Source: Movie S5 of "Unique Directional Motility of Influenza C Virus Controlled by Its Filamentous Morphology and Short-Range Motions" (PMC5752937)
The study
The authors film single, unlabelled influenza C virus particles on glass coated with bovine mucin, which carries the viral receptor. They compare a mostly filamentous strain, Ann Arbor/1/50 (AA), with a mostly spherical one, Taylor/1233/47. The viral spike protein HEF both binds the receptor and, through its esterase, alters it.

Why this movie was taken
It is one of several examples of an individual filamentous AA virus on this surface. There are no cells and no antibody is added. Imaging is by surface reflection interference contrast microscopy: there is no dye, and particles close to the glass appear dark on a grainy pale background; the size of the dark image reflects the area in contact with the glass. In this study, particles longer than 0.5 µm count as filamentous and those under 0.3 µm across as spherical. Single panel, room temperature (25-27°C), one image per second in the methods, played at 100× speed; no clock is printed. Scale bar (black, lower right in the first frame) 1 µm.

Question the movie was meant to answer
What do the position, orientation and apparent shape of a filamentous virus do over time on a receptor-coated surface?

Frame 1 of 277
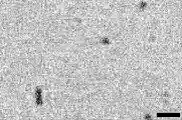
An influenza C filament is lying on a lawn of immobilised bovine mucin, held by many weak bonds at once. Each bond joins an HEF spike on the viral envelope to a 9-O-acetylated sialic acid on the mucin. HEF also carries an esterase that removes the acetyl group and so destroys the receptor it binds. Individual bonds can therefore break and re-form while the particle stays attached, and used receptors may leave a depleted patch that biases where new bonds form. With no cells, motors or antibody here, any sustained travel would have to come from this binding and cleavage together with thermal motion. The movie tests whether the filament stays put, rolls sideways, slides along its length or pivots.

At the start, the best candidate is the one elongated particle, about 0.8 µm long and so above the study's filament cutoff. It is dark along its whole length, so it is probably lying flat with spikes engaged from end to end. Three compact dark spots, and a fourth, fainter one, are also close to the glass; they could be short or spherical particles, or filaments touching by only one end, since contrast reports contact rather than full shape. One frame cannot show whether any of them moves.

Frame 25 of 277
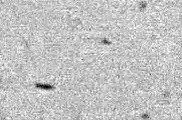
The filament stays attached while changing both heading and position, so its HEF-receptor bonds must be turning over rather than locking it to the mucin. Over the first 12 frames (about 12 s at one image per second) it pivots by roughly 70° about its middle, its two ends sweeping in opposite directions with little net travel. It then briefly swings partway back, turns onward again, and moves about 0.4 µm, mostly sideways to its long axis.

It remains dark along its length, which supports continued end-to-end contact. Sideways travel fits rolling, with bonds breaking along one flank and forming along the other, but sideways slipping would look the same. The backward swing suggests thermal fluctuation contributes; whether esterase-depleted receptors bias the direction is not yet testable. The slight bend midway may mean that the flexible filament was held unevenly.

Two compact particles barely move, arguing against stage drift, while the bottom one creeps about 0.1 µm.

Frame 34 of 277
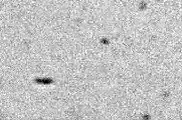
The filament now translates sideways with little turning, stepping broadside across the mucin. Over about 9 s it shifts roughly 0.2 µm perpendicular to its long axis and almost none along it. A small early shift and a near pause are followed by most of the travel, then another pause. Its remaining tilt of under 10° is lost early, so both ends then advance together, unlike the earlier pivot.

This suggests bonds turn over at similar rates along the whole contact. HEF both binds and cleaves, so a filament evenly covered in it would have no built-in leading end, and rolling onto fresh receptors at one flank is plausible. Slipping is not excluded, and so short a run could still be chance. The pale fringe along the trailing flank is probably optical, not visible receptor depletion.

The compact particles shift only slightly and in no shared direction, so stage drift cannot explain the step.

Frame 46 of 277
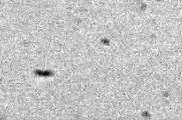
The filament keeps rolling or slipping broadside in the same direction as before, now without the earlier pauses. Over about 12 s it advances roughly 0.3 µm perpendicular to its long axis, with almost no movement along it. Each sampled position lies ahead of the last, somewhat faster midway, and the heading only wobbles by a few degrees.

Unbiased thermal stepping should often reverse, so this longer run strengthens the case for directed motion. The likely bias is HEF's esterase: receptors cleaved under and behind the filament can no longer rebind it, while intact ones remain along the leading flank. The direction would then be set by the filament's own recent path, but the movie does not show cleavage directly. At a typical diameter near 0.1 µm, rolling without slip would amount to about one full turn.

The central compact particle stays put while the bottom one moves about 0.1 µm, mostly late, so shared drift is not the cause.

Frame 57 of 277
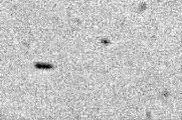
The filament keeps moving broadside in the same direction, so the bias seen earlier persists. Over about 11 s it advances roughly 0.3 µm with almost no movement along its axis. It slows near the middle of the interval while tilted about 10°, one end slightly ahead, then levels as the other end catches up and the pace recovers. Probably the lagging end briefly kept more HEF-receptor bonds until they broke, so the two ends need not step in perfect unison, yet their shared body keeps them together. No sampled position reverses, which further favours a self-made gradient of esterase-cleaved receptors over pure thermal wandering, though cleavage remains unseen.

The bottom compact particle progressively loses contrast late in the interval and shifts about 0.1 µm. Its contact with the mucin has probably shrunk or lifted, perhaps as bonds were lost; whether it is detaching is unclear. The central particle stays in place, again excluding stage drift.

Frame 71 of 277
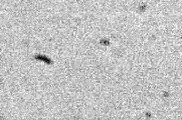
The filament keeps advancing broadside in the same direction, but its two ends have fallen out of step and it now bends. Its middle moves about 0.3 µm in 14 s. After an early step, the middle pushes ahead of both ends, arching the filament; then one end surges while the other, almost stalled until late, covers only about half the distance. The lagging end finally starts to catch up, but the filament is left tilted by roughly 20° and still bowed forward.

Probably the slow end holds more or longer-lived HEF-receptor bonds, perhaps on denser mucin, so the flexible envelope bends before they release. A rigid, pre-bent rod would swing its curve around as it rolled, so a bow that keeps facing forward suggests uneven drag, though slipping remains possible.

The bottom compact particle has partly darkened again, regaining about half of the contrast it lost, so its earlier fading was a partly reversible loss of close contact rather than detachment. The central particle stays in place.

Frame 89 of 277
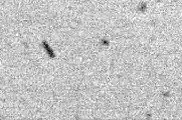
The filament turns as it advances because its ends are still clearing HEF-receptor bonds at unequal rates. Over about 18 s its middle travels roughly 0.45 µm, almost all broadside. The leading end covers about 0.7 µm. The lagging end advances at first, nearly stalls, then moves again in the last few seconds, about 0.3 µm in all. The catch-up suggested at frame 71 therefore did not last: tilt grows from about 20° to nearly 60°, fastest midway, as the filament swings around its slow end.

The path curves with the long axis, so the filament keeps moving across its own length. A steady flow would not be expected to turn with it; rolling toward uncleaved receptors would, though cleavage remains unseen.

The forward bow flattens during the pivot, probably as elastic strain relaxes, although a bent rod rolled partway could also look straighter. The bottom particle fades again, probably loosening its contact, while the central one stays put.

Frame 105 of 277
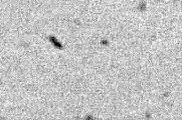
The filament's lagging end is now catching up, so the pivot partly reverses while the virus keeps crossing the mucin broadside. Over about 16 s its middle advances roughly 0.45 µm with little net travel along its axis. The former lagging end covers about 0.55 µm and the former leader slightly under 0.4 µm. Tilt falls from nearly 60° to about 45° in two steps, one in the first 6 s and one after frame 99. Probably the HEF-receptor bonds holding the slow end have released, so unequal grip was local and temporary.

The filament then bends the other way: midway its ends lie ahead and its middle trails, before it nearly straightens while still advancing. The middle may briefly have been held most firmly. However, a bent rod would also flip its bow after half a roll, so this weakens my earlier case against a pre-bent filament.

The central particle stays put, again excluding drift. A new compact contact darkens within one second at the lower border around frame 96, probably landing, although it could have moved into view.

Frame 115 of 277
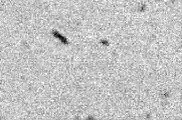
The filament keeps crossing the mucin broadside, its ends again nearly in step. Over about 10 s its middle advances roughly 0.3 µm with almost no travel along its axis, a pace like that of the previous interval. The former lagging end gains slightly more ground, so tilt falls only from about 45° to 40°. HEF-receptor bonds are therefore probably turning over at similar rates along the contact again. The path still turns with the long axis, as expected if cleaved receptors behind the virus bias rolling, though neither rotation nor cleavage is visible.

The filament stays nearly straight. If it rolls without slipping at a diameter near 0.1 µm, this distance is about one turn, in which a strongly pre-bent rod should bow both ways. That favours uneven grip over built-in curvature for the earlier bends, although slipping or a slight curve remains possible.

The central particle remains in place, so stage drift is not responsible.

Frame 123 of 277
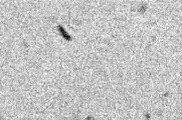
The compact central particle, in place since the start, has lost close contact with the mucin. It is still dark at frame 122 and gone one frame later, with no sign of it nearby. Probably most of its HEF-receptor bonds failed nearly together. A small contact holds few bonds, and a virus that does not move may cleave the receptors it would need to rebind. Interference shows only what lies close to the glass, so the sudden loss cannot distinguish a particle that diffused away from one lifted on a remaining tether.

The filament stays bound and keeps crossing the mucin broadside, its middle advancing about 0.25 µm in 8 s. Its long contact probably lets some bonds break while others hold, and moving gives it fresh receptors. Its ends are out of step again: one gains about 0.35 µm, the other about 0.2 µm, raising tilt from about 40° to just over 50°, so the near-synchrony at frame 115 was temporary. The other compact particles hold position, so drift explains neither event.

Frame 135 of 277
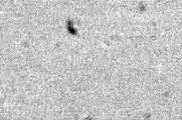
The filament keeps moving broadside, but it now flexes because its ends are gaining ground at different moments. Over about 12 s its middle advances roughly 0.4 µm. The lower end surges early, kinking the filament so that both ends lie ahead of its middle. It straightens as the rest catches up, then the upper end pulls forward and a similar bow returns. That end gains about 0.5 µm and the lower slightly over 0.3 µm, raising tilt to over 65°.

Probably HEF-receptor bonds hold the middle longest while the ends reach uncleaved receptors. A rigidly pre-bent rod rolling between the two bows should have arched the other way; only a straight shape is seen, favouring uneven grip, though a brief reversal could be missed.

At the lost central particle's spot a faint dark contact returns at frame 125, two seconds after the loss. It fades after about 4 s and leaves a weak mark that is partly bright, as expected for a particle held slightly farther from the glass. The particle is therefore probably still tethered there. The upper compact particle stays put, excluding drift.

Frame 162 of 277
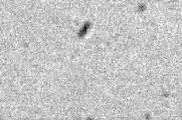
The filament briefly loses much of its grip on the mucin, then re-engages along its whole length. It first straightens, then by frame 142 bends sharply the other way, its middle now ahead and both ends behind. At frame 144 the upper arm turns bright where it had trailed, and total contact falls by about 40% within a second. The upper arm probably lifted as its HEF-receptor bonds failed, while bonds farther down tethered the virus. Contact fades to roughly a third at frame 150, returns next near the upper end, and is full again by frame 153, as if fresh bonds zipped the filament down. The upper compact particle keeps its contrast, so defocus is an unlikely cause.

The bow flips within about 0.15 µm of travel, close to half a turn for a filament about 0.1 µm thick, so a slightly curved rod rolling over explains it as well as uneven grip does.

Over about 27 s the middle advances roughly 0.6 µm, the upper end about 0.85 µm and the lower about 0.25 µm, swinging the axis about 60° through upright. Only about a third of that turn spans the lift; the rest comes before it and after reattachment, when broadside travel resumes.

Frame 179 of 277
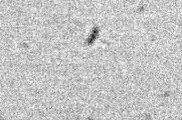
The filament keeps full-length contact and continues broadside, so its restored HEF-receptor bonds support travel again. Over about 17 s its middle advances roughly 0.45 µm with little net movement along its axis. It is slow for the first few seconds, and about half the distance comes in the last 6 s.

Its ends again take turns. The upper end leads first, tipping the axis by about 10°, then the lower end catches up and overtakes it, swinging the axis back slightly past its starting heading. Probably whichever end holds more bonds lags until they turn over.

The path has curved so far that travel now partly opposes its early direction. That argues strongly against flow or drift and fits rolling away from esterase-cleaved receptors, though neither cleavage nor rotation is visible.

The upper and bottom compact particles both pale late while the filament stays dark. They have probably loosened their contacts, but the bottom one's earlier recovery means detachment cannot be assumed.

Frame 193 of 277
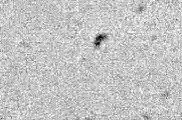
The filament keeps crossing the mucin broadside, but its ends take turns again, and it finishes bent around the spot where the central particle had lost contact. Its middle advances roughly 0.3 µm in 14 s. By about frame 187 the upper end has led while the lower end has gained almost nothing, tipping the axis by about 25°. The lower end then advances by about 0.3 µm, undoing roughly half of that turn. Probably HEF-receptor bonds pinned the lower end until enough of them broke.

During this catch-up both ends move ahead of the middle, bowing the filament forward at its tips, as around frame 135. The hollow of the bow faces the lost particle's spot, where a faint mark has kept flickering, so a particle still tethered there may be holding the middle back. Uneven HEF grip, or a slightly curved filament rolling over, could look similar.

A pale fringe lies on the leading flank, which supports the earlier view that it is optical and not receptor depletion, although part of it coincides with the mark at that spot. The upper compact particle regains some contrast without shifting, so its paling was reversible and stage drift is again excluded.

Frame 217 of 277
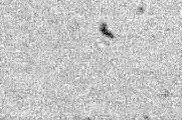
The filament has reached the spot where the central particle lost contact, and its steady travel breaks down there. It shortens by frame 199 with no loss of total contact darkness, so it probably bends more tightly before anything lifts. A gap then opens, and between frames 204 and 205 about three quarters of the dark contact vanishes within a second. Two contacts remain about 0.6 µm apart, with a bright gap centred on that spot. The middle has probably risen off the mucin while both ends hold, making a bridge. A particle still tethered beneath could have snagged or propped it up, but this is a guess.

Contact along most of the length returns by frame 213, which argues against breakage. Within the next 2 s the axis swings by roughly 90° and the middle jumps about 0.5 µm, far faster than broadside travel. At frame 214 only a short contact remains, near the former upper end and pointing between the old and new headings. That end was probably the hinge while the rest broke its HEF-receptor bonds, swept around by thermal motion and rebound, slightly bent. Brief detachment and landing is less likely but not excluded. The upper compact particle stays put.

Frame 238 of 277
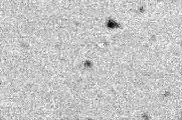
The filament stays bound, but it no longer lies as an extended rod. For the first 7-8 s it keeps full-length contact and its slight bend while creeping broadside about 0.15 µm. Then, within 3-4 s, its contact collapses into a compact, darker patch about 0.4-0.6 µm across. The patch darkens about as much as it shrinks, so the total contact signal hardly changes. Standing on one end would have lost most of it, so the flexible virus has probably folded, bringing its two arms side by side, as its existing bend might favour.

A compact contact reappears at frame 224 and fades by frame 227. It lies within about 0.1 µm of the spot where the central particle had been, so it is probably that particle touching down again on a tether. It neither moves toward the filament nor is needed to explain the patch.

The virus shifts about 0.4 µm in all over 21 s, both before and after folding, so its bonds keep turning over. By frame 238 it has a tapered tail, perhaps one arm starting to extend. Another compact contact appears abruptly at the end, probably a landing. The upper particle stays put, excluding drift.

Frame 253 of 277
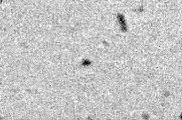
The filament reopens into a straight rod, so its compact state was reversible and it kept its full length. From frame 239 to 241 most of the patch turns bright, leaving a thin dark strip along its leading side. Interference brightens as a gap widens, so much of the virus probably lifted as HEF-receptor bonds failed, while the remaining ones tethered it. Close contact returns by frame 242, then two short arms form an elbow and open over about 8 s into a straight contact roughly 0.85 µm long. Elastic recovery of the envelope probably drives this, with new bonds pinning each arm down. Regaining about the original length, with no second particle shed, favours a fold, though partial lifting may also have shortened the contact.

The contact's centre shifts about 0.4 µm, mostly during lifting and reopening, so this is not clean rolling.

The newly landed central particle darkens in place, probably gaining bonds. At the spot of the earlier central particle a faint mark still flickers, darkening sharply at frame 248, as a loosely tethered particle would.

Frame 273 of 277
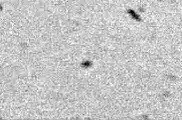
The reopened filament resumes directed broadside travel, so folding and partial lifting only interrupted it. Over about 20 s its middle advances roughly 0.6 µm with almost no travel along its axis, back near its earlier pace. HEF-receptor bonds are probably breaking on one flank and forming on the other again, which fits rolling toward uncleaved receptors, although rotation and cleavage remain unseen.

The ends again step unequally. The upper end nearly stalls for the first 7 s while the lower end advances, turning the axis and arching the middle forward. The upper end then follows, and the bow reverses so that the middle trails, before the filament straightens. Locally uneven grip could do this, but so could a slightly curved rod rolling over; the sampling does not separate them.

The filament now lies close beside the upper compact particle, which has barely shifted, so drift is excluded. The faint particle vanishes and reappears at its old spot, supporting a loose tether.

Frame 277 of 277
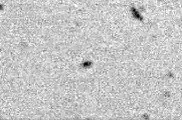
The filament is still crossing the mucin broadside when the movie ends, with its ends again taking turns. Over about 4 s its middle advances only 0.1-0.15 µm, close to its usual pace. The upper end gains about 0.2 µm, while the lower end lags until a small step in the last second, so the axis turns by roughly 10°. HEF-receptor bonds probably released sooner at the upper end, leaving the lower end as a partial pivot. Contact stays dark along its length, so no further lifting or folding is evident.

The filament closes on the upper compact particle, which stays in place and separate, so drift is again excluded and merging is not shown.

Across the movie, the filament keeps its full length but varies its contact: it travels mostly broadside, pivots, bends, partly lifts and folds. Rolling biased by receptor cleavage remains the best explanation, but without label or an esterase-inhibited comparison here, neither rotation nor cleavage is shown.

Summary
Influenza C HEF binds mucin through many weak receptor bonds, and its esterase destroys those receptors. One filament, about 0.8 µm long, stays on the mucin almost throughout and ends about 5.6 µm from its start after a winding path of about 7 µm (about 276 s at one image per second; average net speed about 20 nm/s).

It first pivots about 70° (0-12 s), then travels mostly broadside, with its ends often taking turns and its axis bending. The path curves with the axis, so by about 165-180 s it partly opposes its early direction. Interruptions follow: one arm lifts (about 144-152 s); the middle arches off at the spot where a compact particle had lost contact (about 205-211 s), before a swing of roughly 90° within 2 s; and the filament probably folds (about 226-238 s). It then lifts partly, reopens at about its original length and resumes broadside travel.

Rolling from cleaved toward intact receptors best explains the directed runs, but neither rotation nor cleavage is visible. Later work summarises the influenza C findings as receptor destruction preventing virions from retracing their steps (PMC6516830). In a companion movie of this study, particles slow markedly after anti-esterase antibody is added, which fits, although antibody could also hinder binding.

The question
The filament changes all three properties. Its position shifts by several micrometres, mainly across its long axis (frames 12-135, 153-193 and 253-277). Its orientation changes gradually through unequal end movement (71-105) and abruptly in swings (1-12, 213-215). Its apparent shape is usually a straight or slightly bent rod, but it shortens (144-152), splits into two contacts (205-211) and becomes compact (226-238), then recovers each time.

The movie answers this clearly for one particle's contact with the surface, but only partly for its true shape, because lifting and folding can look alike. It does not show the mechanism, or how typical this filament is; the study describes it as an example with frequent turns, beside others that run straighter.

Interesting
1. The ends alternate as leader, as in frames 71-105 and 179-193. Locally longer-lived bonds may pin one end until they fail. I am confident of the alternation and moderately confident of the cause; a curved rod rolling over explains some bows, such as the quick flip between frames 135 and 142. Test: vary receptor density, and track rotation with a sparse envelope label.

2. The filament recovers after losing up to about three quarters of its contact, and it reopens after compacting. Many bonds and an elastic envelope could let it explore without leaving. I am fairly sure of recovery. Folding is likely because total contact darkness was kept as the patch shrank, but it is not proven. Test: image height and whole-particle fluorescence together, and measure bending stiffness.

3. A compact particle loses contact between frames 122 and 123, yet its spot keeps flickering and darkens again at frames 224-226 and 248, so it is probably still tethered. The filament stalls, bridges and then swings at that same spot, so other viruses may act as obstacles that cause turns. I am fairly confident of the shared place, but one encounter cannot prove the cause. Most compact contacts here barely move, but spherical particles of this strain do travel in a companion movie, so small size alone does not hold them. Test: compare turning where filaments meet bound particles with turning on clear mucin.

